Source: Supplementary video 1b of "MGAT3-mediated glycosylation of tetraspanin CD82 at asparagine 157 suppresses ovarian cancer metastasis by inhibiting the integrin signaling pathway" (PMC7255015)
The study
The authors make human ovarian cancer cell lines that stably express Flag-tagged CD82, a membrane protein, or versions of it that cannot be glycosylated at chosen asparagines, and test how the cells adhere, spread and migrate.

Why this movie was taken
It is one of three time-lapse movies (1a-c) of ES2 cells: empty-vector control (MCS), wild-type CD82 and the N157Q mutant. The caption does not say which is which; from the order in the text, 1b is most likely wild-type CD82. It is a single field of live cells in transmitted light (the paper says bright-field), with no fluorescent marker. The coloured dots and lines are tracks added by hand in ImageJ (MTrackJ), one colour per cell; six cells were followed per group. The methods give one image every 5 min over 4.5 h, at 37 °C; no clock or scale bar is visible in the frames supplied.

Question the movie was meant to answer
How far and how fast do individual cells of this line move, for comparison with the other two lines?

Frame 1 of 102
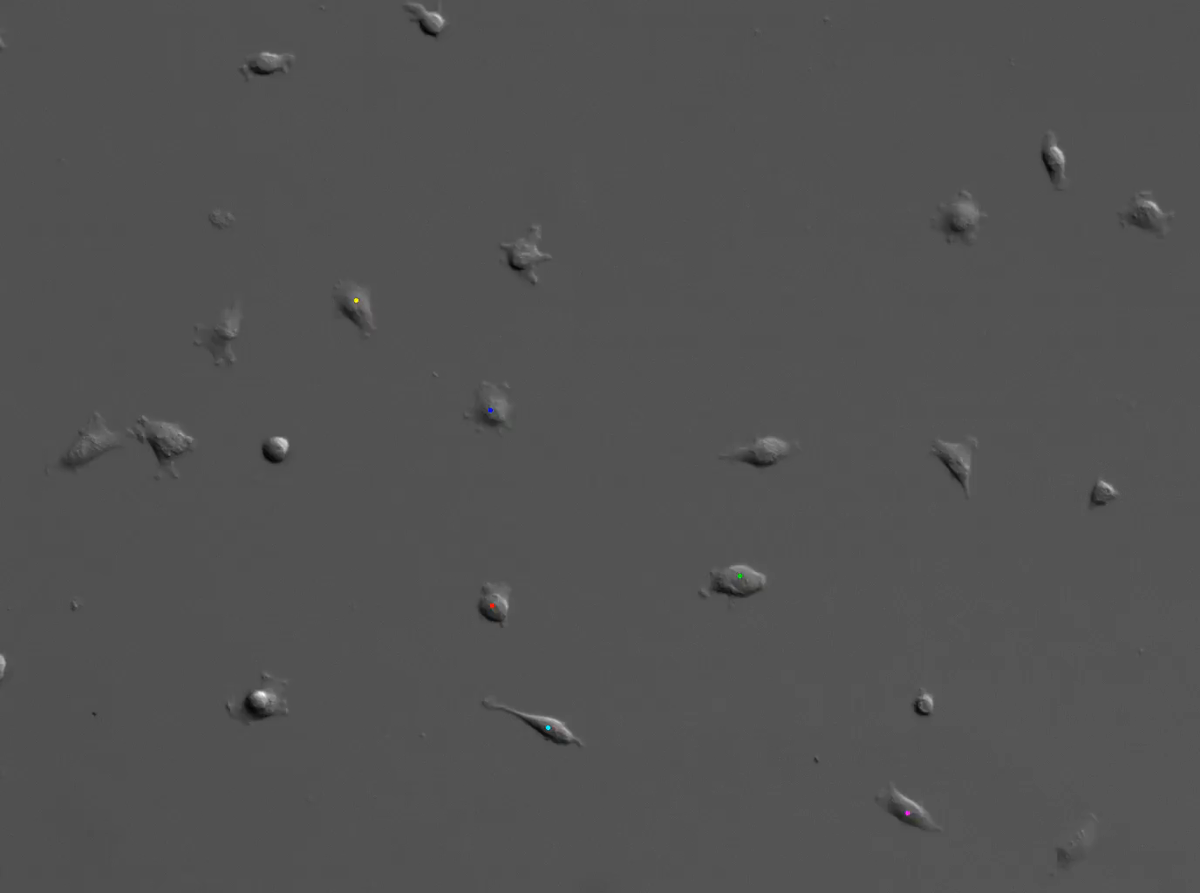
These are ES2 ovarian cancer cells, sparse enough that nearly all must move alone, without neighbours to pull or block them. Each crawls by pushing actin-rich protrusions forward, anchoring them to the substrate through integrins, and contracting with myosin to free its rear. Speed therefore depends on how adhesion is made and released, and persistence on keeping one front dominant. CD82 is a tetraspanin that, in other work, gathers integrins and signalling receptors into membrane domains, alters their trafficking and usually restrains migration; its N-glycans can tune those partnerships. This line probably carries wild-type CD82, and the movie tests how far its individual cells travel. Nothing here shows CD82 itself.

The population is attached but unevenly spread and polarised. One tracked cell has a compact body and a long, thin process, probably a tail still held by adhesions, though its direction of travel is not yet known. Others, such as the broad cell at the left of the close-up, extend several short protrusions at once, suggesting competing fronts. The tall, smooth sphere beside it has little visible spread margin; it could be entering mitosis, poorly attached or dying. The six tracks are still single points, so no movement can be judged yet.

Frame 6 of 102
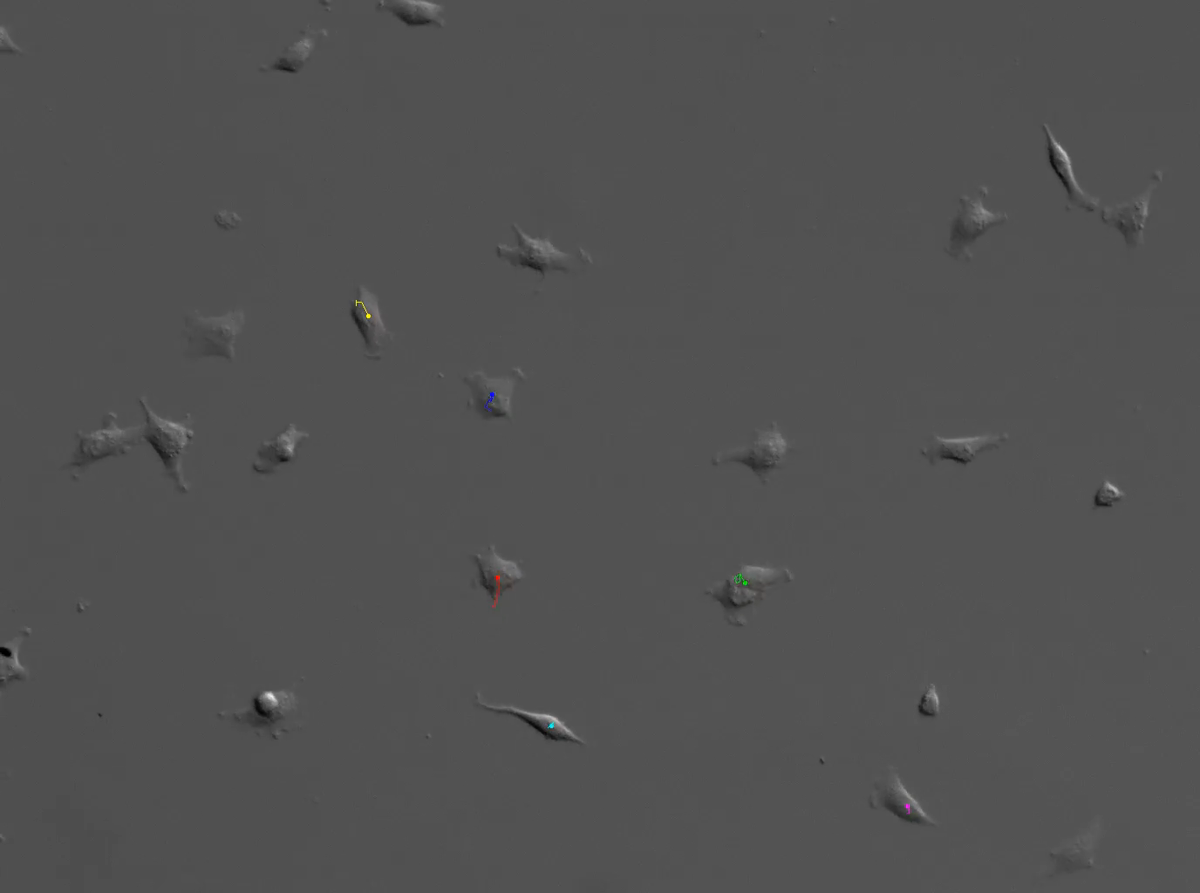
Over this interval the cells spread much more than they travel: most flatten and rearrange their protrusions while the cell bodies barely shift. The clearest case is the untracked sphere, which holds its shape at first, then pushes thin lobes from opposite sides and loses height. That argues against the earlier options of mitotic entry or death; it was probably poorly attached, and actin-driven protrusions are now gaining integrin anchorage. Similar flattening elsewhere suggests recent plating or recovery from disturbance, so early track steps may partly record spreading.

The red-tracked cell moves farthest, toward the side where it already had protrusions. Its body advances mainly in the middle of the interval, then slows as it broadens with several corners. The cyan-tracked cell keeps its long process and makes almost no net progress beyond the small drift shared by debris, so polarity alone is not moving it. At upper right, an elongating cell sends a process to its neighbour, apparently touching it.

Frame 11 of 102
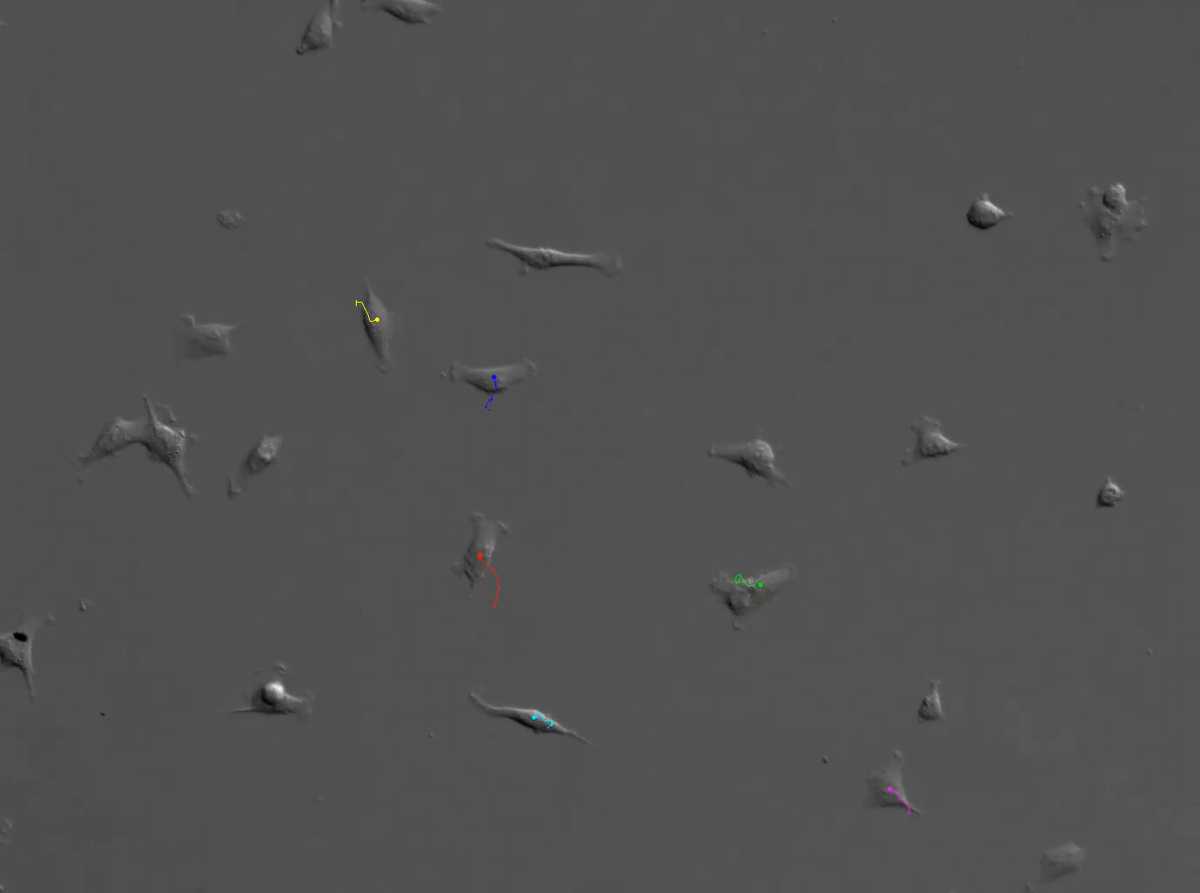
Several cells now turn spreading into travel by favouring one front and releasing the opposite side. The blue-tracked cell widens its leading side between two lateral arms, drawing out a short tail. That tail is gone in the last step, leaving a crescent, as expected if myosin contraction pulled it free once rear adhesions gave way. The magenta-tracked cell follows its broad front, its narrow rear trailing. The red-tracked cell extends a forked front, but its body stalls midway, probably because its rear is still anchored.

The cyan-tracked body shifts toward its long process, so my earlier reading of that process as a tail was probably wrong. The former sphere is now low and drawn out between its two lobes, so its flattening is nearly complete. The lobed cell below it differs: it keeps a tall, smooth ball while its protrusions lengthen, so the ball is either its own thick body or a round cell sitting on it.

At upper right, the elongated cell closes on its neighbour, then abruptly shortens into a compact body apparently on top of it. A nearby cell also rounds up, which could be early mitosis or loss of adhesion.

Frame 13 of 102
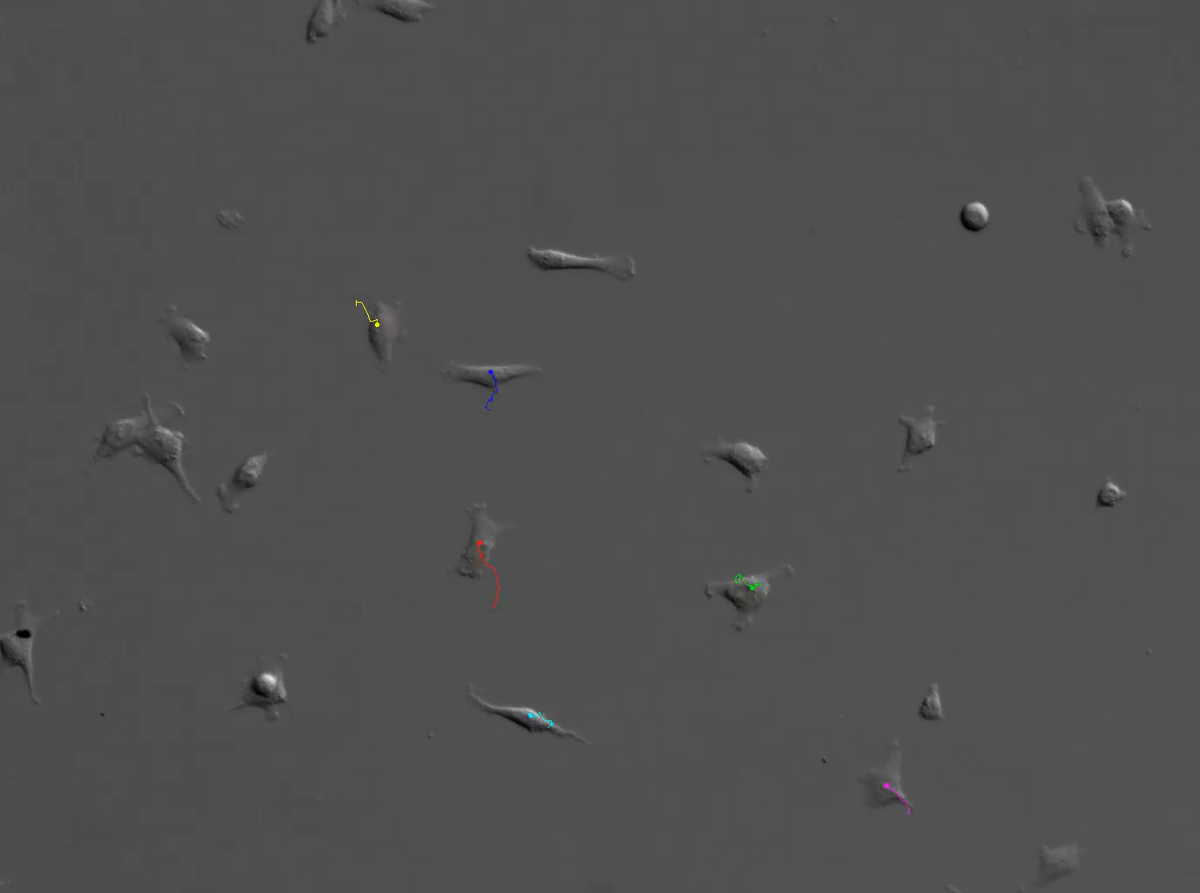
The cells now move mostly by retraction: weakly held sides pull in, and whether that yields travel depends on whether a front remains opposite. The untracked elongated cell near the top centre shows this best. Its trailing end shortens much faster than its fan-shaped front advances, so the body is drawn forward, probably by myosin contraction as rear adhesions yield. The red-tracked cell also pulls in some of its rear and its body advances again, which fits the anchorage suggested earlier. In contrast, the green-tracked cell narrows its broad arm to a thin process and its body slips back, losing part of its gain. The yellow-tracked cell draws in its upper tip and broadens with almost no net travel.

At upper right, the rounding cell loses its last points and becomes a smooth sphere. This favours mitotic rounding, though detachment remains possible until it divides or respreads. In the neighbouring pair, the round body now sits beside the spread cell, so the earlier overlap was at most partial or brief.

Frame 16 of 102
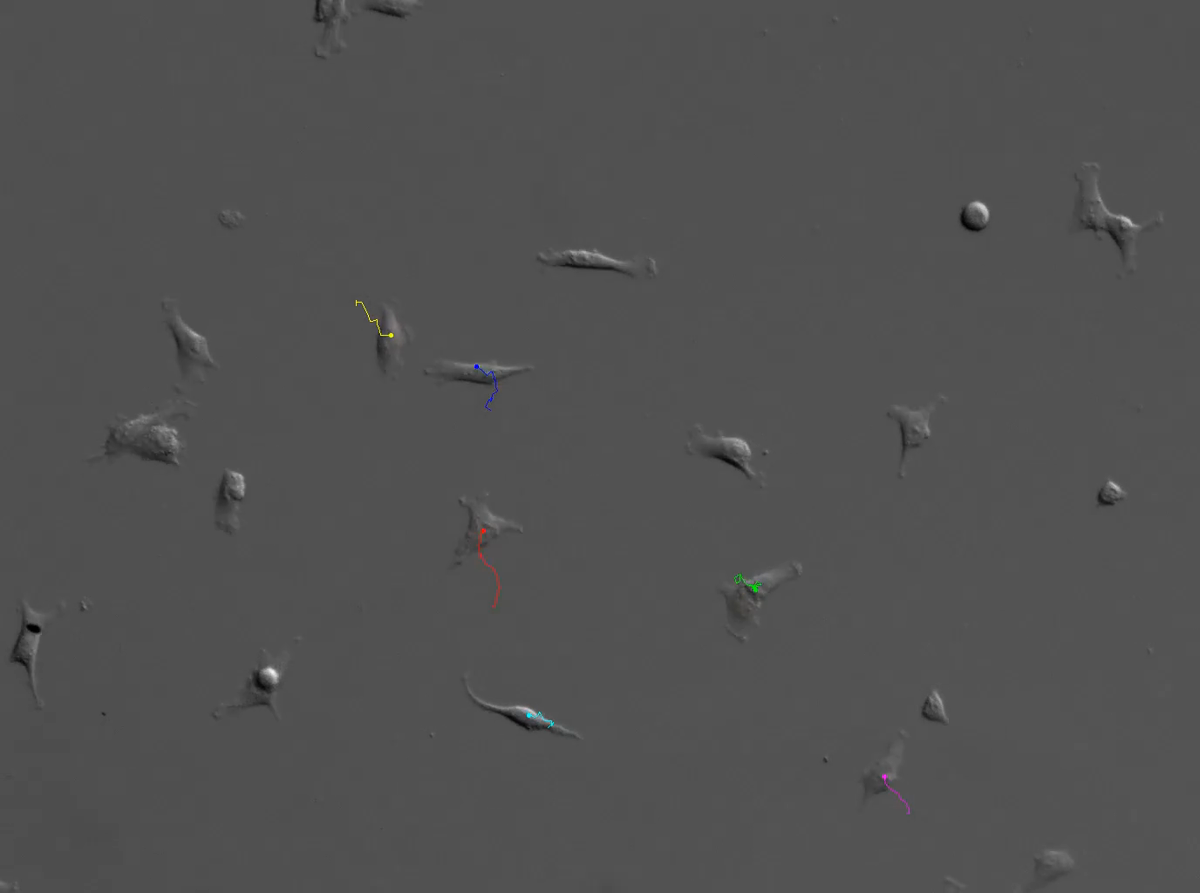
Rear release and turning now dominate: the cells pull in old anchors and shift their leading edge sideways. The untracked broad cell, or touching pair, at far left shows the release best. Its long tail holds through most of the interval, then vanishes in the last step, leaving a blunt, ruffled edge, as if its adhesions failed under myosin tension.

The blue-tracked cell extends one lateral arm of its crescent and moves toward it, so its front has probably rotated. The red-tracked cell narrows its rear but grows a new side process as its advance slows, suggesting competing fronts. The green-tracked cell broadens two arms and gains almost nothing.

At upper right, the pair's compact body flattens and sends out arms again while touching its neighbour, so its rounding was temporary, not mitotic. The isolated sphere stays round and undivided, leaving mitosis open. The ball above the lobed cell stays spherical while the lobes lengthen, which favours a separate round cell on top.

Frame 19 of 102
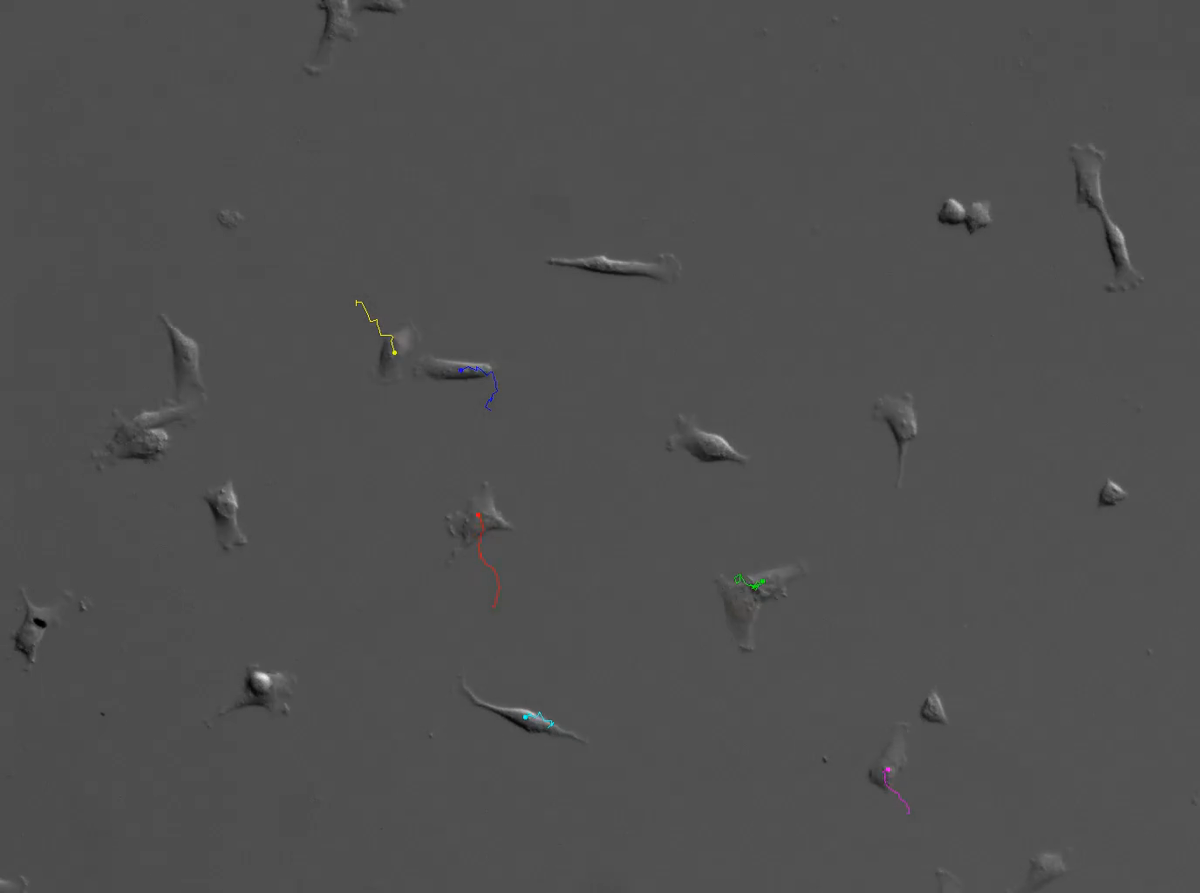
The isolated sphere at upper right divides, which settles the mitosis question. It first elongates and pinches at the middle, as an actomyosin ring would do, then becomes two bodies of similar size. By the last step both have turned angular while still touching across the narrow neck, so the daughters are starting to re-adhere before they separate.

To their right, the touching pair straightens into a dumbbell, with ruffled fronts at opposite ends and a narrow waist between. The two cells are probably repolarising away from each other, as in contact inhibition of locomotion, but remain attached. At far left, by contrast, two cells have just grown into contact.

The blue-tracked cell keeps moving along its chosen arm and draws in the opposite one, supporting the front rotation inferred earlier. The cell at the far-left edge loses its long tail abruptly in the last step. The yellow-tracked cell opens a broad lamella to one side, yet its body shifts elsewhere, so that protrusion is not yet pulling it. The cyan- and green-tracked cells barely move.

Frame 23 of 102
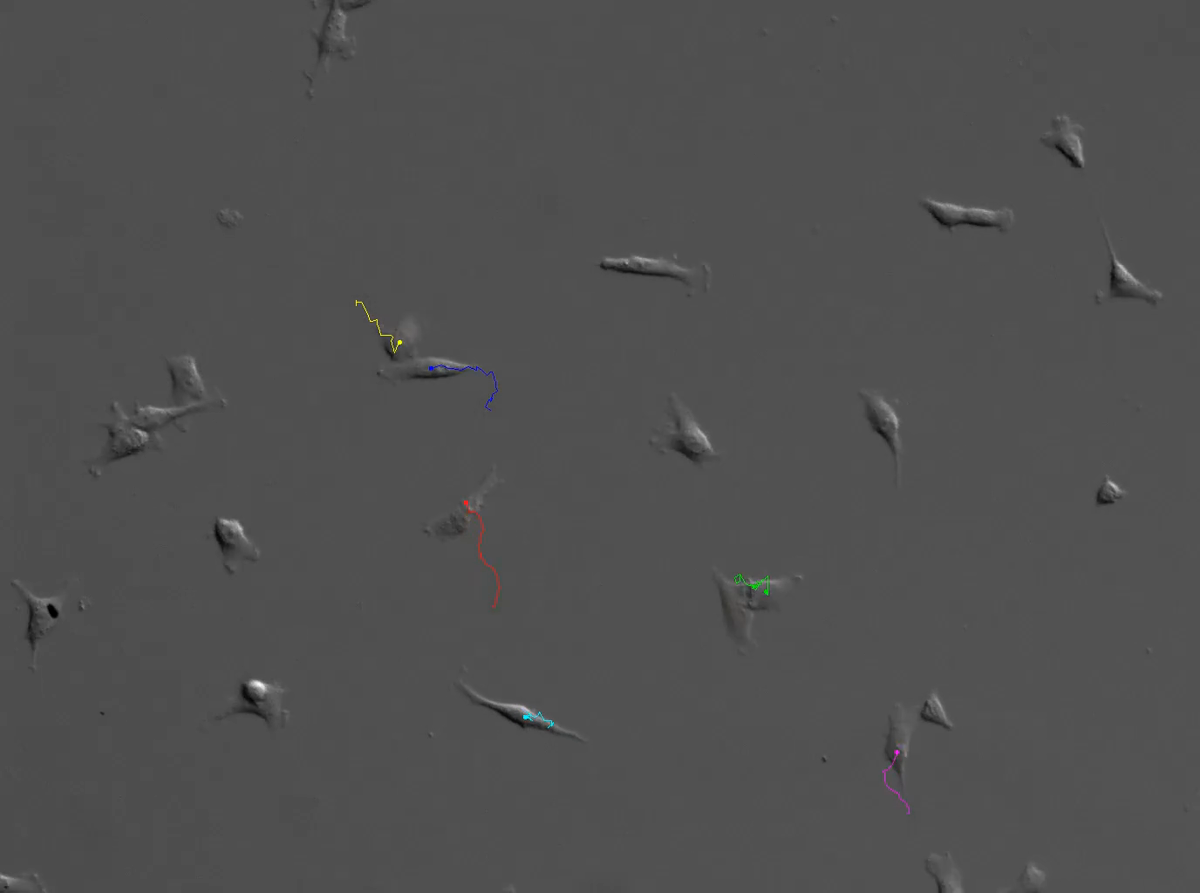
The two contacting cells at upper right finally part. Their fronts keep pulling in opposite directions, stretching the waist to a thread that gives way in the last step. The upper cell springs back into a compact body, while the lower keeps a fine process toward its former partner, probably a retraction remnant. This supports the repolarisation proposed earlier.

The new daughters flatten and extend in opposite directions, one with a fan-shaped front. They still form a continuous dumbbell, so an intercellular bridge may still join them.

Tail release again drives some bodies forward: the isolated cell in the close-up sharpens its rear to a point, then loses it within one step. The blue-tracked cell travels steadily, its tip reaching the edge of the yellow-tracked cell as that cell withdraws its lower side; contact-triggered withdrawal is possible. The magenta-tracked cell changes course toward its long front, whereas the cyan-tracked cell stays put.

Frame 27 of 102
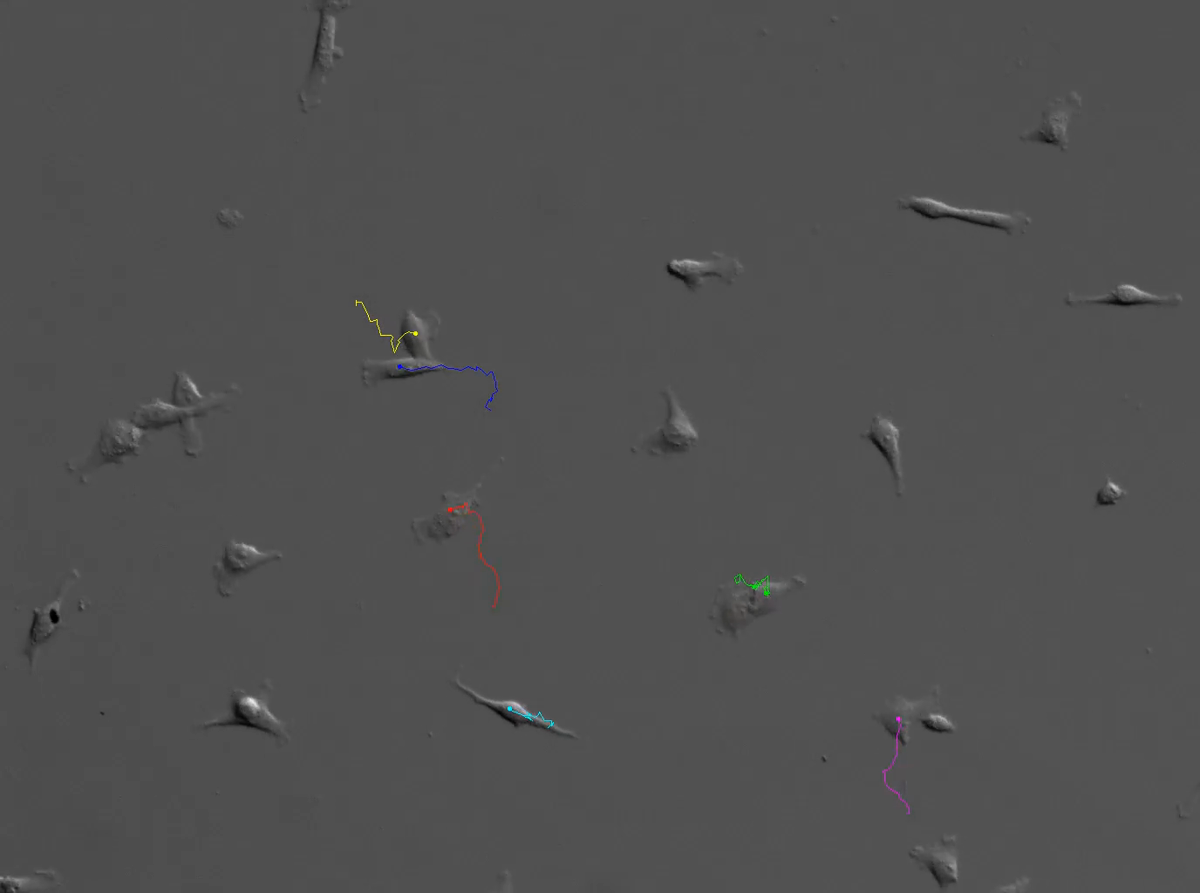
Contact no longer reliably turns cells away: some part while others cross. In the far-left cluster, a blunt process emerges on the opposite side of the elongated cell, in line with the upper cell, and lengthens as that cell's exposed body shrinks. The upper cell is probably crawling under or over its neighbour, though a side branch of the neighbour is possible. The yellow-tracked cell instead reverses, its body moving into its broad lamella and away from the blue-tracked cell, which slides on past.

The daughters pull farther apart, thinning their waist but staying joined. To their right, the recently freed cell loses its fine process in the first step. A short free strand appears where the tip had been and is gone one step later, so the process probably snapped, leaving its outer part behind while the stump was drawn in. The cell then becomes bipolar.

The magenta-tracked cell advances with its tail attached, then loses it in the last step. The red-tracked cell turns sideways, the cyan-tracked cell creeps, and the green-tracked cell reshapes without travelling. The ball on the lobed cell blends into it more, weakening my two-cell reading.

